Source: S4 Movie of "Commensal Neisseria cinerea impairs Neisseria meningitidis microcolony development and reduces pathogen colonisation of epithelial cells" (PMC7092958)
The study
The authors examine how the commensal Neisseria cinerea and the related pathogen Neisseria meningitidis each interact with human epithelial cells in culture, and whether the presence of one species affects the behaviour of the other on the cell surface.

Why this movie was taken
It is the single-species condition, for comparison with co-infections. A monolayer of A549 human airway epithelial cells was infected with wild-type N. meningitidis 8013 expressing sfCherry (red) at an MOI of 50; no N. cinerea was added. Red reports the bacteria; the epithelial cells carry no fluorescent label. The paper calls a persistent bacterial aggregate more than 5 µm across a microcolony. Single panel, widefield fluorescence (EVOS, Texas Red channel), 37°C and 5% CO2, unwashed. One frame every 10 min, 28 frames. The methods say imaging began 1.5 h after infection and ran for 4.5 h, to 6 h; the caption says a 6 h period, but the frame count fits 4.5 h. No clock or scale bar is seen in the first and last frames.

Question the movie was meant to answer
How are meningococci alone arranged on the epithelial surface, and do the size, shape, number or position of their groups change over time?

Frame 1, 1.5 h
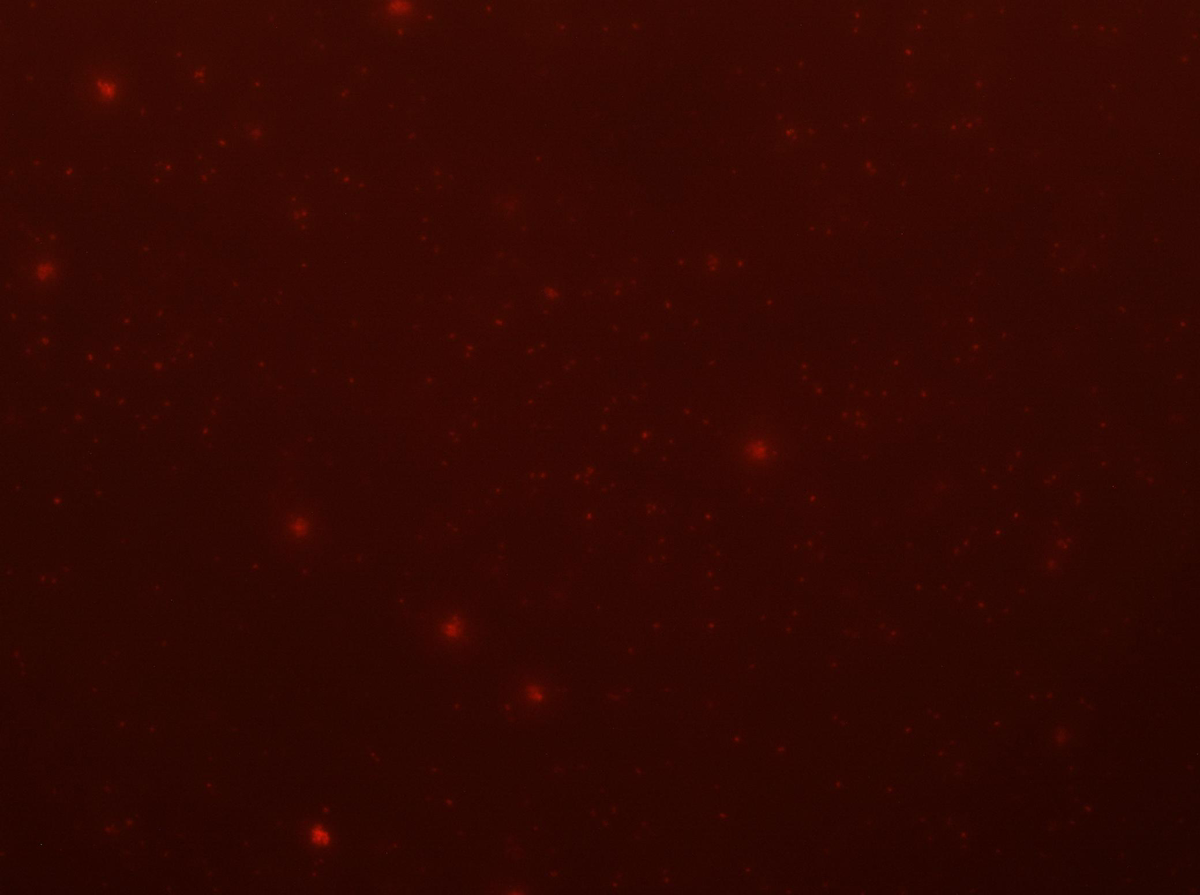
The system is a layer of human A549 airway epithelial cells, unlabelled and so unseen here, carrying meningococci that reveal themselves by sfCherry. In other work, *N. meningitidis* attaches with type IV pili, long retractile fibres that also bind bacterium to bacterium. Repeated pilus extension and retraction pulls cells into rounded, fluid-like aggregates that can exchange members and fuse, while division adds cells. With no *N. cinerea* present, the movie tests what meningococci do alone: stay scattered, build microcolonies, merge or disperse.

At 1.5 h the population is mostly dispersed. Hundreds of small points, probably single cocci, diplococci or tiny clumps, lie across the layer, some in twos and threes that could be daughters or recent neighbours. Fewer than ten much brighter, compact aggregates stand far apart, their halos suggesting bacteria piled several deep. Two or three divisions since infection could hardly build these from one founder, so bacteria probably clumped in the medium or inoculum, or gathered after landing. They are candidate microcolonies, but one frame without a scale bar shows neither persistence nor the 5 µm threshold. Because the culture is unwashed, some bacteria may still be floating, and the diffuse haze may include them; attachment must be judged by which ones stay put.

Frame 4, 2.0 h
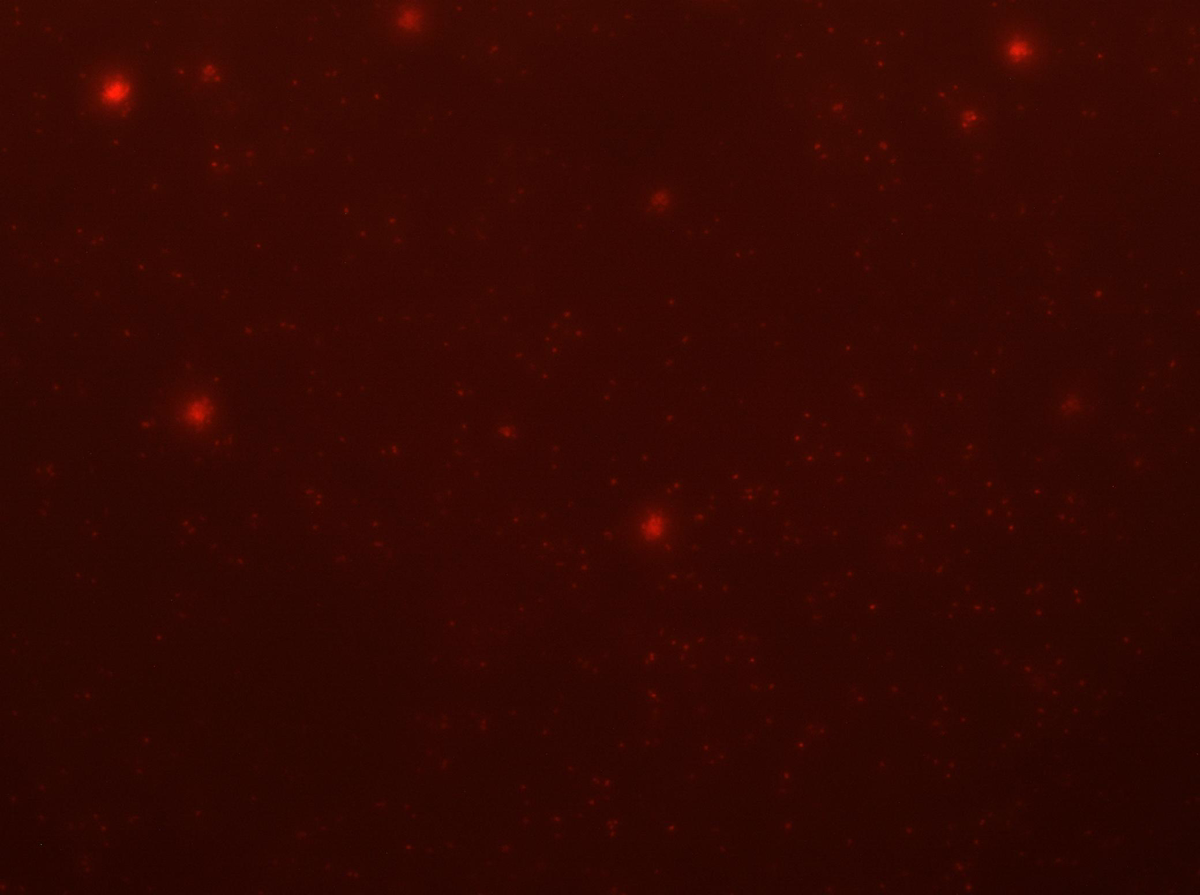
Most of the meningococci are still mobile, and only a few groups have a lasting hold. The compact aggregates seen at 1.5 h away from the upper edge were gone from their places ten minutes later, others have since appeared elsewhere, and the single bacteria are rearranged in each frame, almost none keeping its place over ten minutes. The field itself hardly shifted, because two aggregates near that edge kept their places throughout. So the earlier picture of bacteria lying across the layer needs refining: some are probably suspended just above it or held too briefly to stay, while others may crawl over the cells by pulling on their pili, as gonococci crawl together to form microcolonies in other work [PMC5142622].

The anchored aggregate near the corner became larger and brighter, mainly between 1.7 and 1.8 h, and a small cluster beside it also brightened in place. A step within ten minutes is too fast for division alone, so these groups probably captured passing bacteria or clumps through pilus contacts, though a focus change could enlarge the halo. No merger was caught, and ten-minute sampling cannot identify the moving aggregates from frame to frame.

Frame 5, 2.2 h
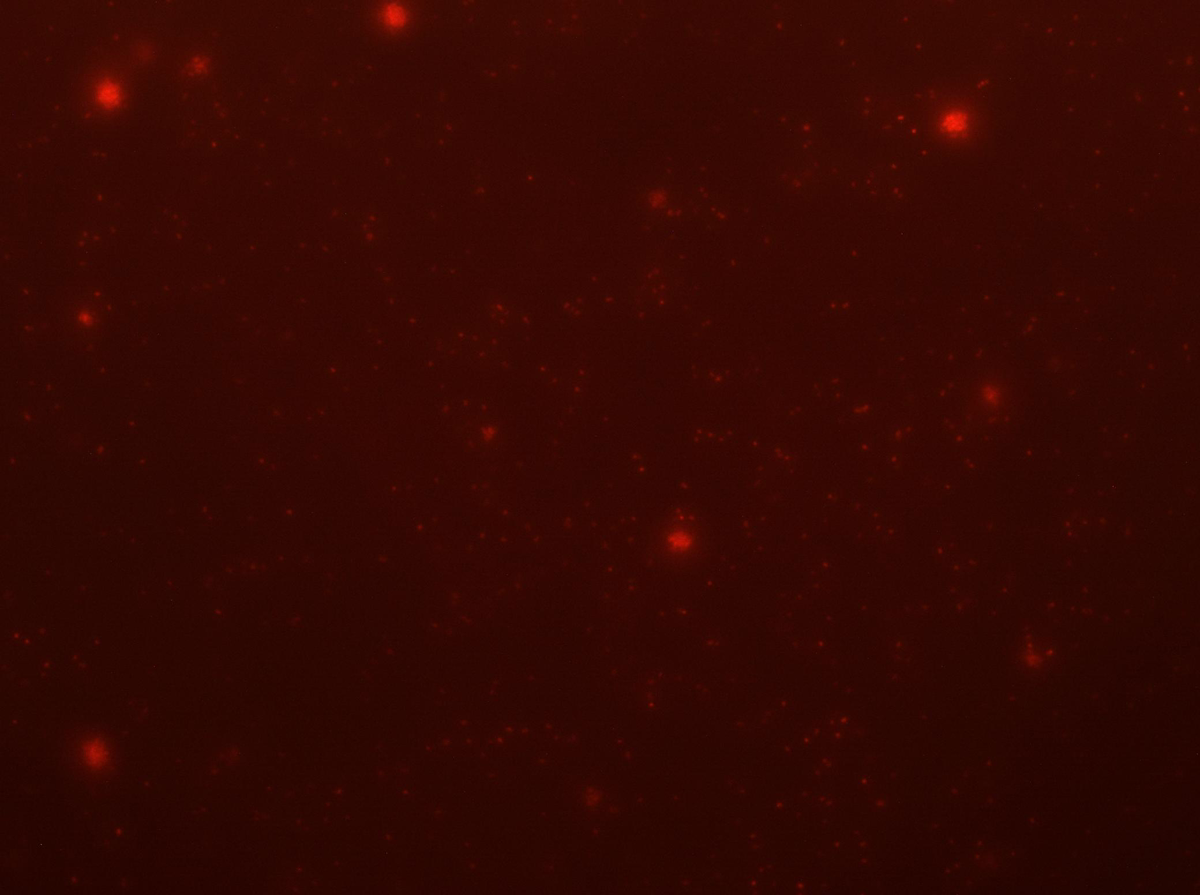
The meningococci are building up at a few held sites while most of the population keeps moving. Near the upper right, a loose cluster whose members could be told apart at 2.0 h has become a large, bright, compact aggregate at almost the same place. The compact aggregate that lay just above it is gone. The two may have fused, as neisserial microcolonies crawl together and merge in other work [PMC5142622]. Yet the new aggregate gives clearly more light than both did together, so other bacteria must also have joined if this was a fusion, or a larger aggregate settled there instead. Contact fell between frames, and division cannot supply this gain in ten minutes.

More groups now seem anchored: besides the corner aggregate and its small neighbour, the one at the upper edge and two smaller clusters nearer the middle stay close to their former places. One interval is too short to call the newer ones persistent. Elsewhere, the bright aggregate at mid-left has disappeared and another has appeared near the lower left, and single bacteria are again rearranged, so exchange with a mobile pool continues.

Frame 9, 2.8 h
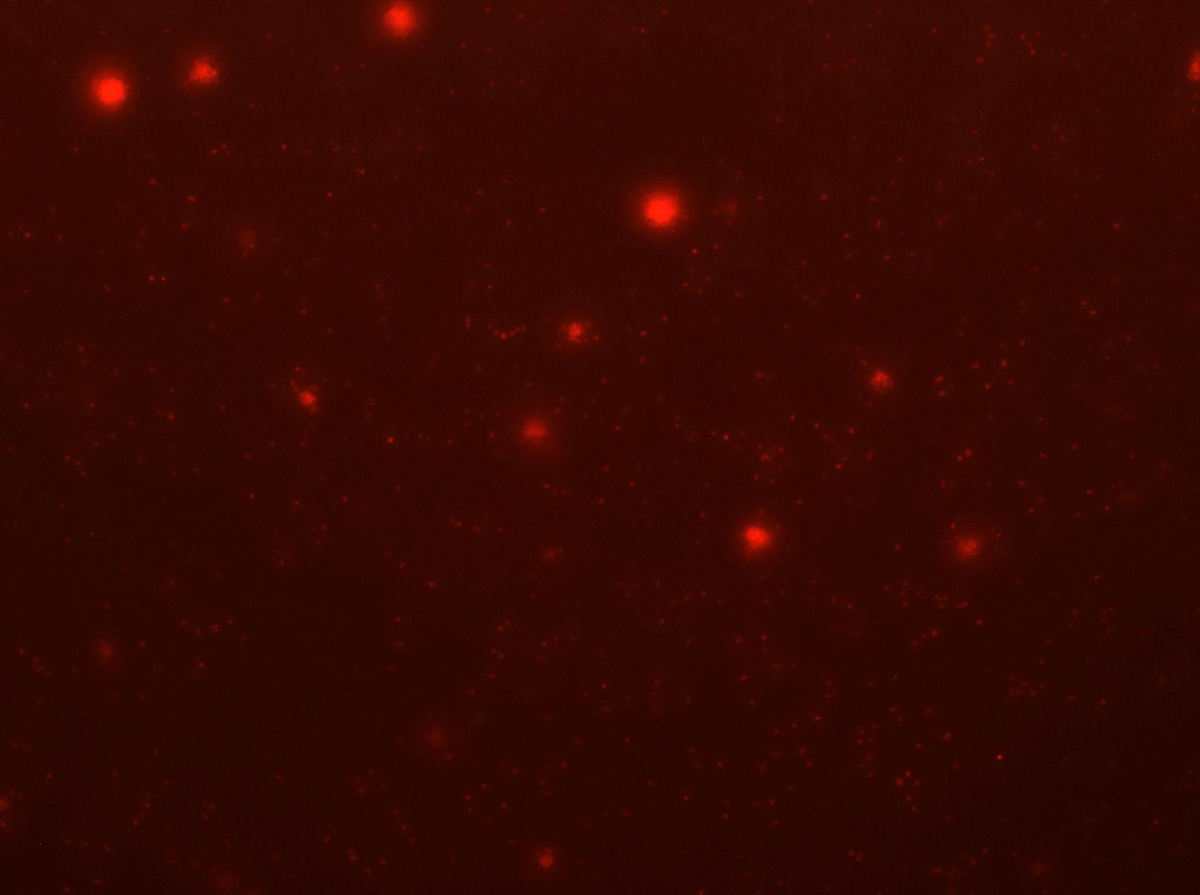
The anchored meningococci are growing by catching bacteria from the mobile pool, and one faint cluster above the middle has now become the brightest microcolony candidate in the field. It held its place throughout, stayed dim until 2.3 h, then jumped several-fold in light by 2.5 h and enlarged further by 2.8 h. That step is too large for division, so it probably captured another aggregate, but which one is unclear. At 2.3 h two aggregates lay about equally far away and both were gone at 2.5 h: one resembling the earlier upper-right aggregate, and a new arrival at the upper edge. The gain is close to what the upper-edge arrival contained, and only about two-thirds of what the other did.

Proximity alone is not enough: a very bright aggregate near the corner pair at 2.5 h had vanished ten minutes later, while the pair gained far less than it contained. The small corner neighbour grew more steadily, which suits gradual capture plus division.

One of the two middle clusters shifted and then disappeared. Only four sites clearly persist through this interval; the aggregates lower down are newly arrived.

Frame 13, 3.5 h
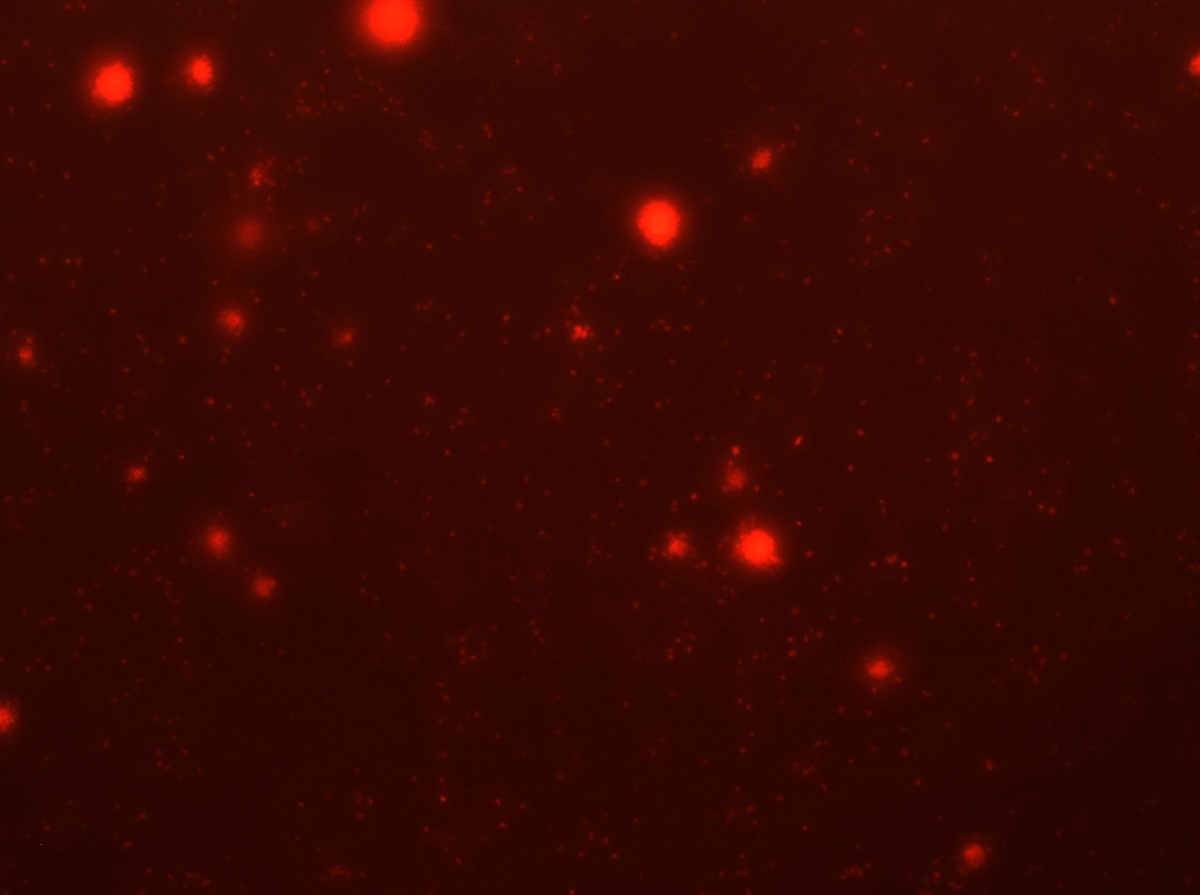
The anchored microcolonies are still growing, and capture and division probably both contribute. The one above the middle widens gradually by roughly a fifth to a third over its 2.8 h size and stays compact and rounded, while its light rises about 1.7-fold. That is a little less than one doubling, so division over these 40 minutes could nearly explain it. The upper-edge aggregate enlarges much more, which suggests it also takes in arriving bacteria.

A lower site shows how unsettled newer groups are: its bright aggregate was missing at 3.0 h, with only a loose clump nearby. From 3.2 h, two neighbouring aggregates held roughly that place, and one became much larger between 3.3 and 3.5 h while its partner stayed separate. It probably absorbed a passing aggregate, since several nearby ones vanished in that step and its light rose more than two and a half times.

Two more sites have now held since 2.8 h: a blurred cluster below the corner pair and an aggregate at the right edge. Most smaller groups still come and go.

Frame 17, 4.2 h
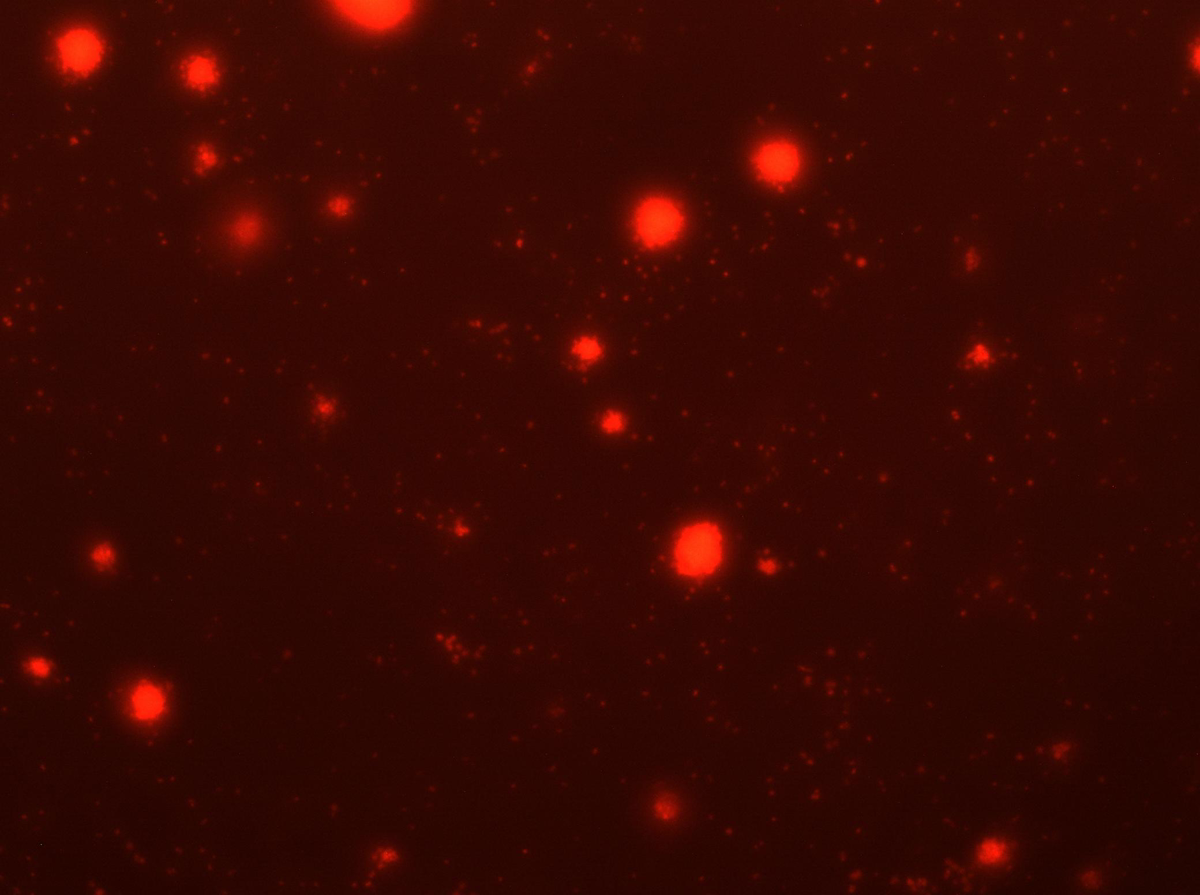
The meningococci are now merging into larger microcolonies, and the strongest case yet for fusion appears, while new small groups keep forming so the number of aggregates does not fall. The two lower aggregates kept their sites until 3.7 h. By 3.8 h a single, larger mass lay between them, slightly elongated along the line that joined them, with almost exactly the light of the two combined, and it was nearly round by 4.0 h. That fits fluid-like coalescence, probably driven by pilus retraction. By 4.2 h it had become slightly oval again along another axis and about a sixth brighter, so it may have caught another group. The fused mass ended closer to the smaller partner's site while the microcolony above the middle stayed fixed, so the smaller partner was perhaps the better anchored.

The cluster to the upper right of that microcolony roughly doubled in diameter in 40 minutes and its light rose nearly tenfold. This is too much for one or so divisions, so it must be capturing bacteria, and it stays separate from its large neighbour, which gained only about a third.

The corner aggregate, held until 4.0 h, then moved well over half its own width away from its stationary small neighbour. Holds can evidently slip, or the host cell beneath may move.

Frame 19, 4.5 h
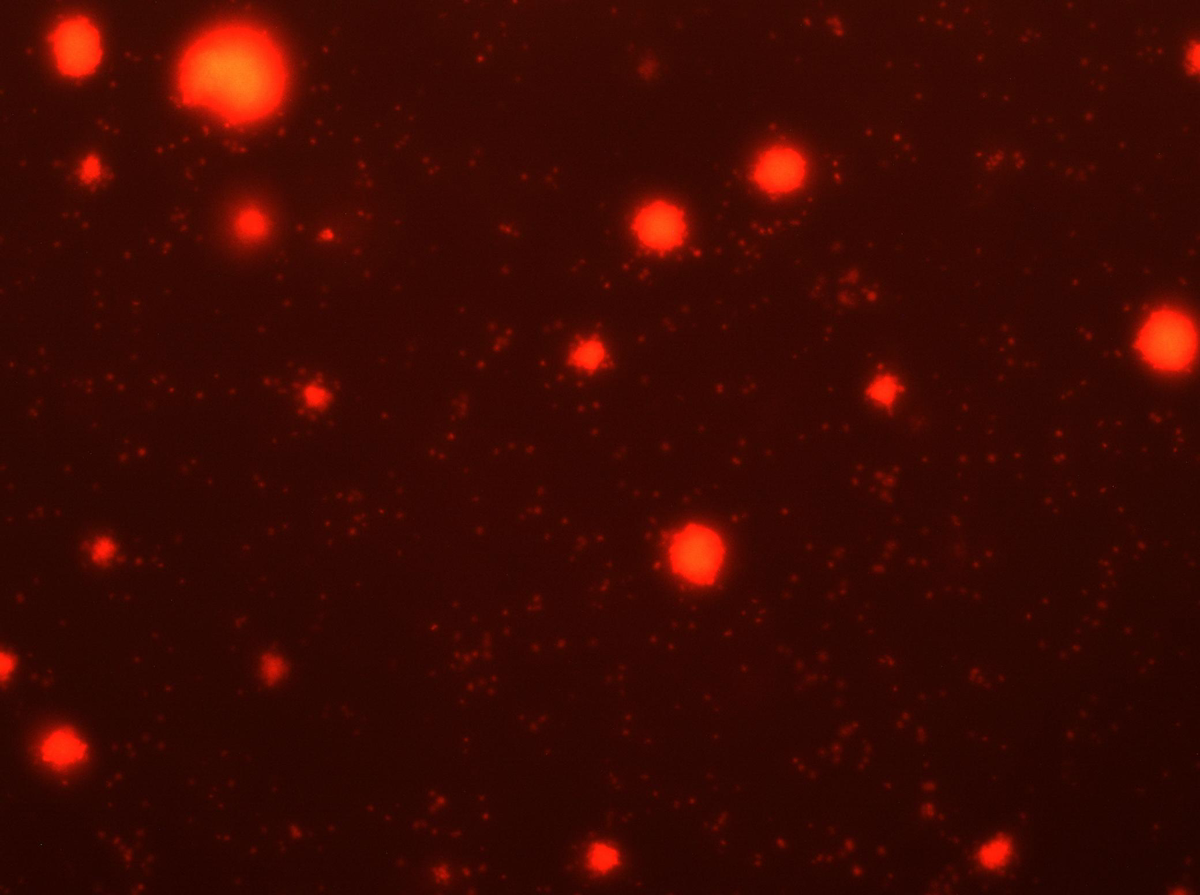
The meningococci are still concentrating by fusion, and even a very large microcolony can lose its hold. The upper-edge microcolony and the corner aggregate's small neighbour both kept their places until 4.3 h, when a newer group had also grown just below that neighbour. By 4.5 h all three were gone from their sites, and one huge mass covered the neighbour's place, broad enough to be the upper-edge microcolony with a small group added. A notch in its border would suit masses still rounding up as pili pull them together. In the same ten minutes the corner aggregate gained almost half its light and became elongated, so it too probably took in a group; a smaller cluster to its lower side may be another remnant. Which small group went where cannot be told, and the mass may instead have come from beyond the field.

The upper-edge microcolony had held for about three hours, so long residence does not make a hold permanent. Mobility extends to other large aggregates: one appeared at the right edge within ten minutes, too fast for growth there, and the lower-left one shifted after 4.3 h. The microcolony above the middle and the earlier fused mass stayed put and gained only about a tenth and a fifth in light since 4.2 h, so division adds slowly compared with these mergers and arrivals.

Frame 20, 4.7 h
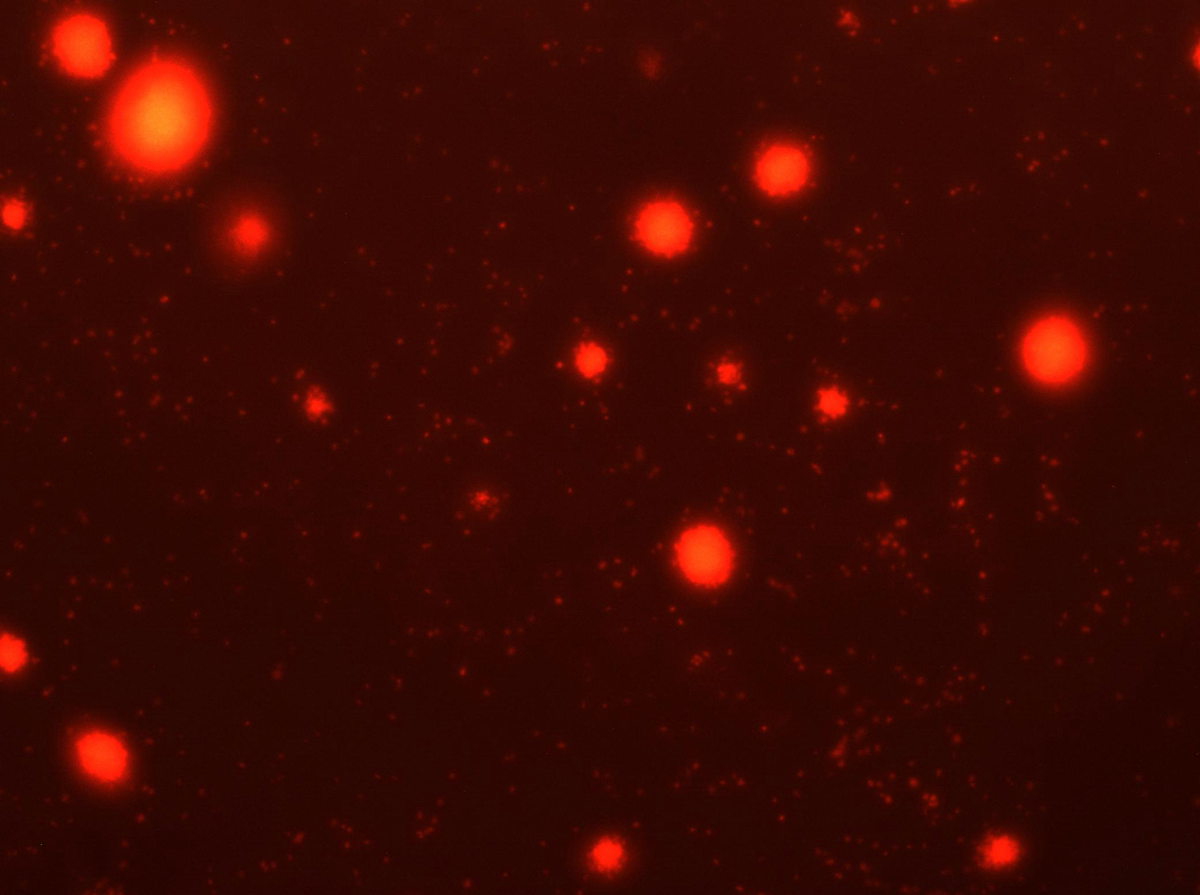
The large mass beside the corner aggregate is behaving as one body. Its notch has closed into a smooth, oval outline, while the whole mass has moved most of its own width toward the corner aggregate. Its area and light are similar, so it reshaped rather than grew, as fused meningococci do in other work when pili keep detaching and re-pulling. No bright cluster remains on the ground it uncovered, which weakens the idea that it merely settled over the small neighbour and favours that group's incorporation, into this mass or the corner aggregate. It has almost reached the corner aggregate, but the two are still separate.

Size does not ensure a hold. The right-edge aggregate probably slid well inward, though a replacement is possible. The lower-left one shifted again, became elongated and gained about half its light, so it probably caught another group as it moved. The pair above the middle and the earlier fused mass barely moved, so the others' displacement is not a field shift. Smaller groups still come and go, showing continued exchange with the mobile pool.

